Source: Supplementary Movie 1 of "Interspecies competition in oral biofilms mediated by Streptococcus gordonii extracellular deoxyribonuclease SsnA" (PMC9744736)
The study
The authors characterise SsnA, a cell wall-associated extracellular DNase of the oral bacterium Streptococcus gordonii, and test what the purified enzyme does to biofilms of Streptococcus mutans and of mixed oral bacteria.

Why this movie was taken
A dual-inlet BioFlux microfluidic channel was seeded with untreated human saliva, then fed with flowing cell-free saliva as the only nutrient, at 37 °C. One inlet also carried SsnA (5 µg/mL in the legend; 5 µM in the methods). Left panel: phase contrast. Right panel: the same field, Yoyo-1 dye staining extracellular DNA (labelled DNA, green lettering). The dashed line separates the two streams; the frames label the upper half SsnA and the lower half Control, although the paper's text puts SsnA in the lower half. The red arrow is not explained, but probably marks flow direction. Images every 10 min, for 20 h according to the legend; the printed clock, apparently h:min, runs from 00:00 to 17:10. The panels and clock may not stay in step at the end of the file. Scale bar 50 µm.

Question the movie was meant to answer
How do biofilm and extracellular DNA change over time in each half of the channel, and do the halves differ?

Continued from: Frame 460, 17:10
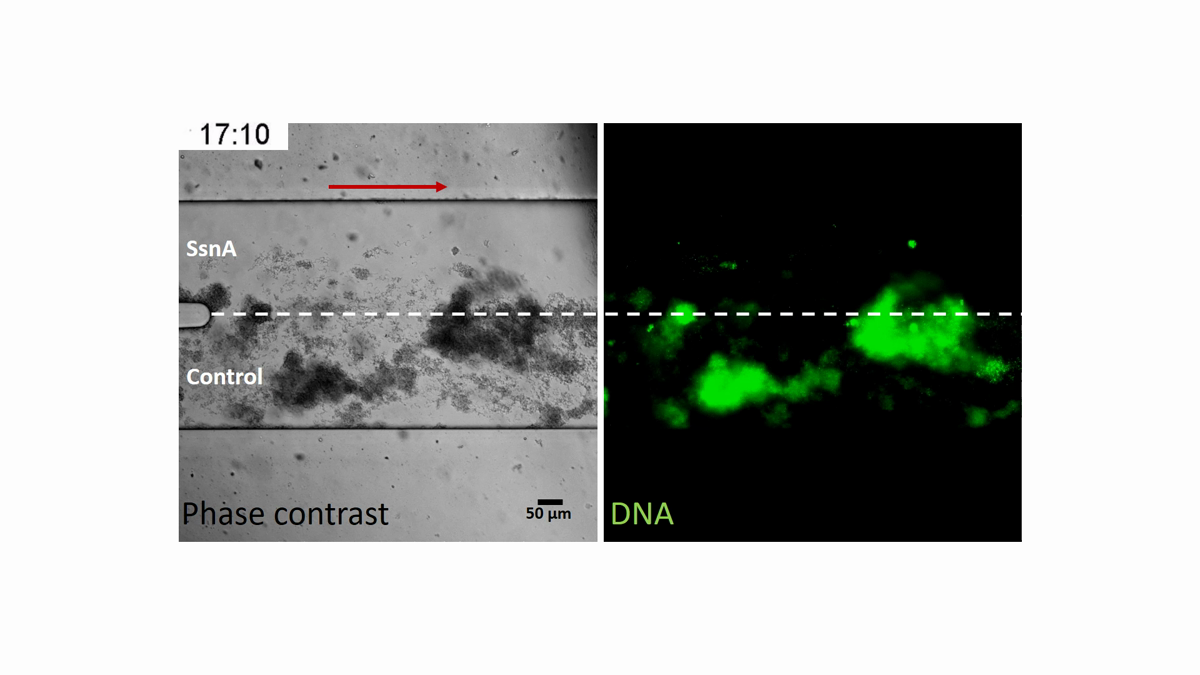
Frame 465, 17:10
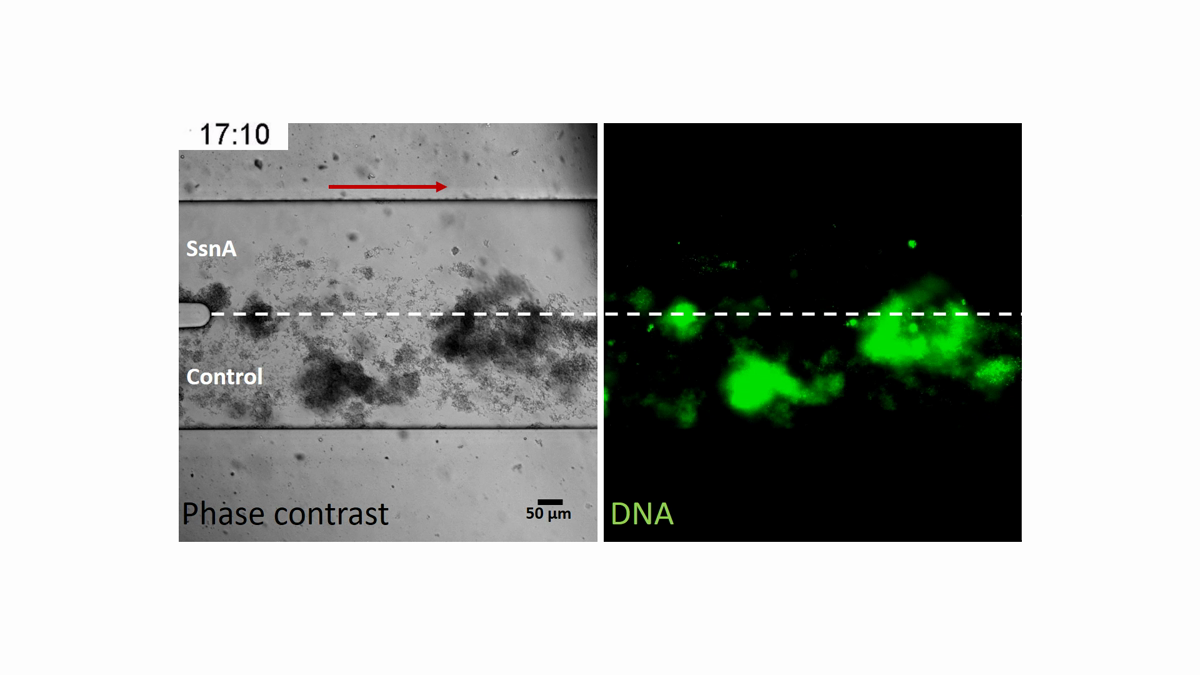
Flow is compacting one of Control's aggregates while loosening the other. The mid-lane mass slides roughly 40-60 µm downstream, but the tip of its stained tail advances only about 10 µm, so the body closes up on material that is probably anchored.

The big interface aggregate barely moves as a whole, yet its interior becomes patchier in biomass and Yoyo-1 signal together, while granular material thickens just downstream. It is probably thinning and leaking material. Since biomass thins too, and on both sides of the interface, this is no clear sign of digestion. The granular downstream colony holds, and its stained area broadens, perhaps by catching what is released.

Near the divider, the interface clump draws in or loses its dim Control-side material. One downstream cluster near the outer wall detaches.

Deeper in SsnA, the patch and main DNA spot hold, and the granular clusters shed on the SsnA side stay put, so they are probably attached. The stuck clock still rules out rates.

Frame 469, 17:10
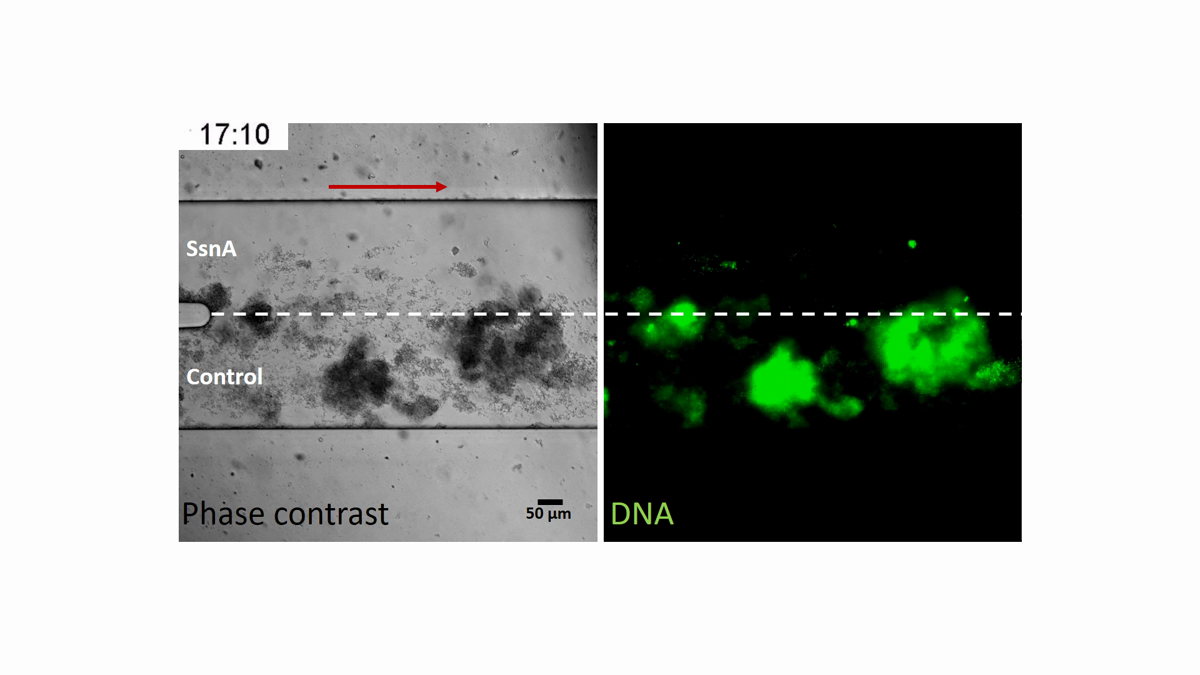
Flow is now pulling Control's two large aggregates away from weaker attachments. The mid-lane mass advances roughly 40-50 µm and rounds up, while its stained tail swings about 45 µm toward the outer wall. A small, dim cluster stays exactly where the tail had lain, so the tail probably peeled off it. The anchor I inferred there evidently released the tail but kept its own grip on the surface.

The interface aggregate, whose upstream side had been nearly still, slides about 35-50 µm downstream and bulges toward the outer wall as it draws back most of its SsnA-side lobe. Biomass and Yoyo-1 signal retreat together, and the dim gap left inside it also looks thin in phase contrast. Displacement under flow therefore explains the change better than selective digestion. The granular downstream colony holds beside it.

Near the divider, dimly stained material reappears on the Control side of the bright core, probably a new arrival. Deeper in SsnA, the patch and main DNA spot hold, and scattered granular clusters still line its margin.

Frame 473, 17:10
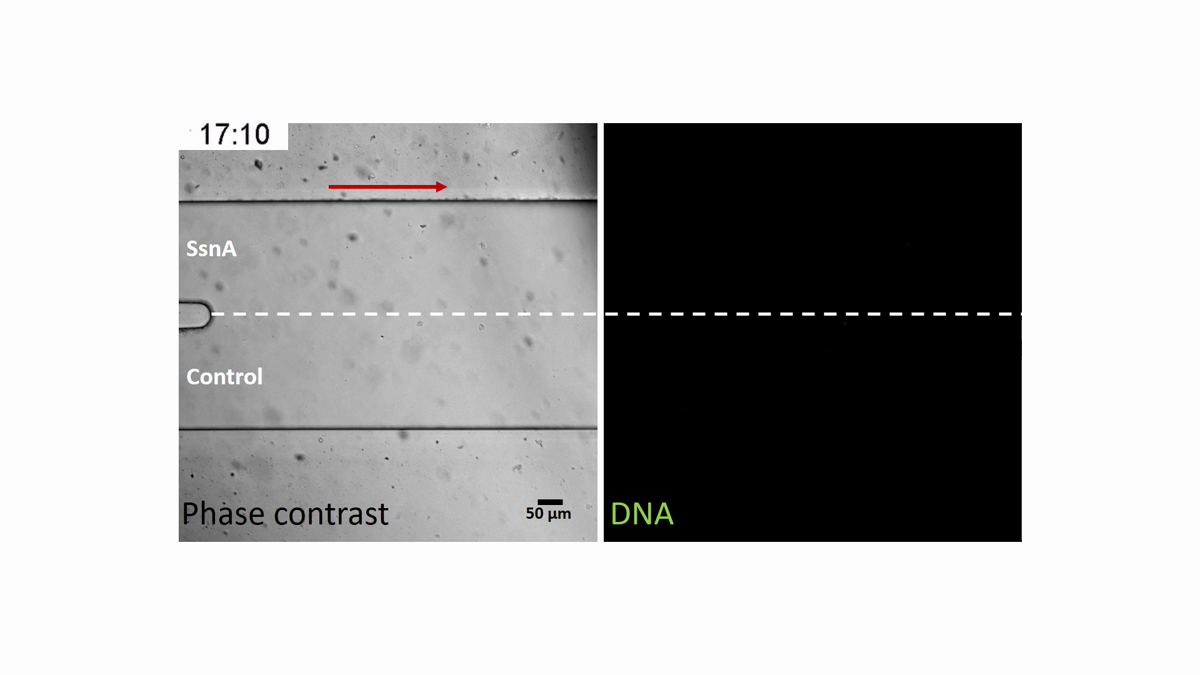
The bacteria have almost certainly not been cleared from the channel; the movie has returned to its opening image while the printed clock stays at 17:10. Both lanes are almost bare at once, including the granular downstream colony and SsnA's patch, which had held for hours. Detachment or digestion would be expected to leave some remnants or tightly attached cells, and SsnA delivered in one stream would not readily strip both lanes together.

Every detail matches the start of the experiment. The loose dark particle in SsnA is back at its 00:00 position, before its first hop by 00:10. Illumination has regained its opening brightness after declining throughout. Yoyo-1 shows only the same barely detectable traces, at the main SsnA spot and at a Control spot beside the interface, the latter where it sat before its shift at 07:00. A washout would not bring these back together.

The last evidence on SsnA is therefore the preceding state: abundant biomass and DNA in Control; in SsnA a smaller, slowly growing patch, one fixed DNA spot and a biofilm-lined margin, with the uncertainties over seeding, biofilm age and labels unresolved.

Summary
Salivary bacteria attach, divide on saliva and build clusters that flow can move, merge or tear. Both lanes began almost bare, with only faint DNA traces (00:00). Fixed DNA spots strengthened in both by 02:30. Control's first colony was visible from about 01:30 and doubled in area roughly hourly; its Yoyo-1 signal appeared only at about 05:00, so stainable DNA followed biomass. A clump crossing Control in stops and starts, gone by 08:30, probably shed cells, and by 09:30 clusters formed a stream-aligned band. From about 12:00, DNA-bearing aggregates arriving from upstream outpaced local growth. Between 14:00 and 17:10 they collided, compacted, stretched and detached, behaving as soft, cohesive solids; one tore from its anchor at 16:10. Brightening usually accompanied compaction, so it probably reflects stacking more than new release. In SsnA, a patch that landed around 10:50-11:00 grew several-fold and slowly gained DNA signal, one DNA spot persisted, and biofilm lined the interface and divider. Aggregates kept moving after the clock stuck at 17:10; the final bare images repeat the opening image and are not clearance.

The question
The movie answers partly. Biofilm and stainable DNA increase strongly in the half labelled Control and much less in the half labelled SsnA, though SsnA is not free of growth. The lanes start alike at 00:00, differ by 09:30, and differ clearly at 16:00 and in the first 17:10 frame above. The most specific contrast is in DNA rather than biomass: from about 11:40 to 15:30, biofilm along SsnA's margin and divider shoulder stains far less than equally dark Control biofilm. An eDNA-cutting enzyme would produce this. The cause is not established: there is one channel, Control was fed by upstream aggregates perhaps from few sources, and seeding and biofilm age may have differed. Material near the interface received an unknown dose. The paper's text reverses the lanes, so even the direction needs confirming. In a companion movie with the same labels (Supplementary Movie 2), a large, DNA-stained colony spans both halves, so the lane contrast here is not seen every time.

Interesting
First, DNA-rich aggregates migrate, merge and tear, leaving anchored remnants (16:00-16:10). Internal cohesion may exceed surface adhesion in places, and stainable DNA did not guarantee retention. I am confident of the behaviour, less so of DNA's role. Test: stepped shear on matched aggregates, with DNase or polysaccharide-degrading enzymes added late.

Second, Control's downstream colony grew for about three and a half hours before detectable DNA. SsnA's patch also gained DNA only hours after landing. Early growth may need little eDNA, with lysis or release coming later; detection limits could also explain the lag, and this age effect could mimic digestion. Moderate confidence, from few colonies. Test: a more sensitive eDNA stain plus a live/dead marker, and SsnA added at different ages.

Third, the main DNA spot deep in SsnA brightened early, levelled off by about 12:40 and persisted through the last images before the reset. Its DNA may be shielded inside a permeabilised bacterium or host cell, the enzyme may be inactive there, or the DNA may resist it; some dental-biofilm DNA structures resist mammalian DNase I (PMC12089357), but this was not tested for SsnA here. The persistence is clear; the cause is a guess. Test: high-resolution imaging with membrane and host-cell markers, an exposed-DNA control, and catalytically inactive SsnA.

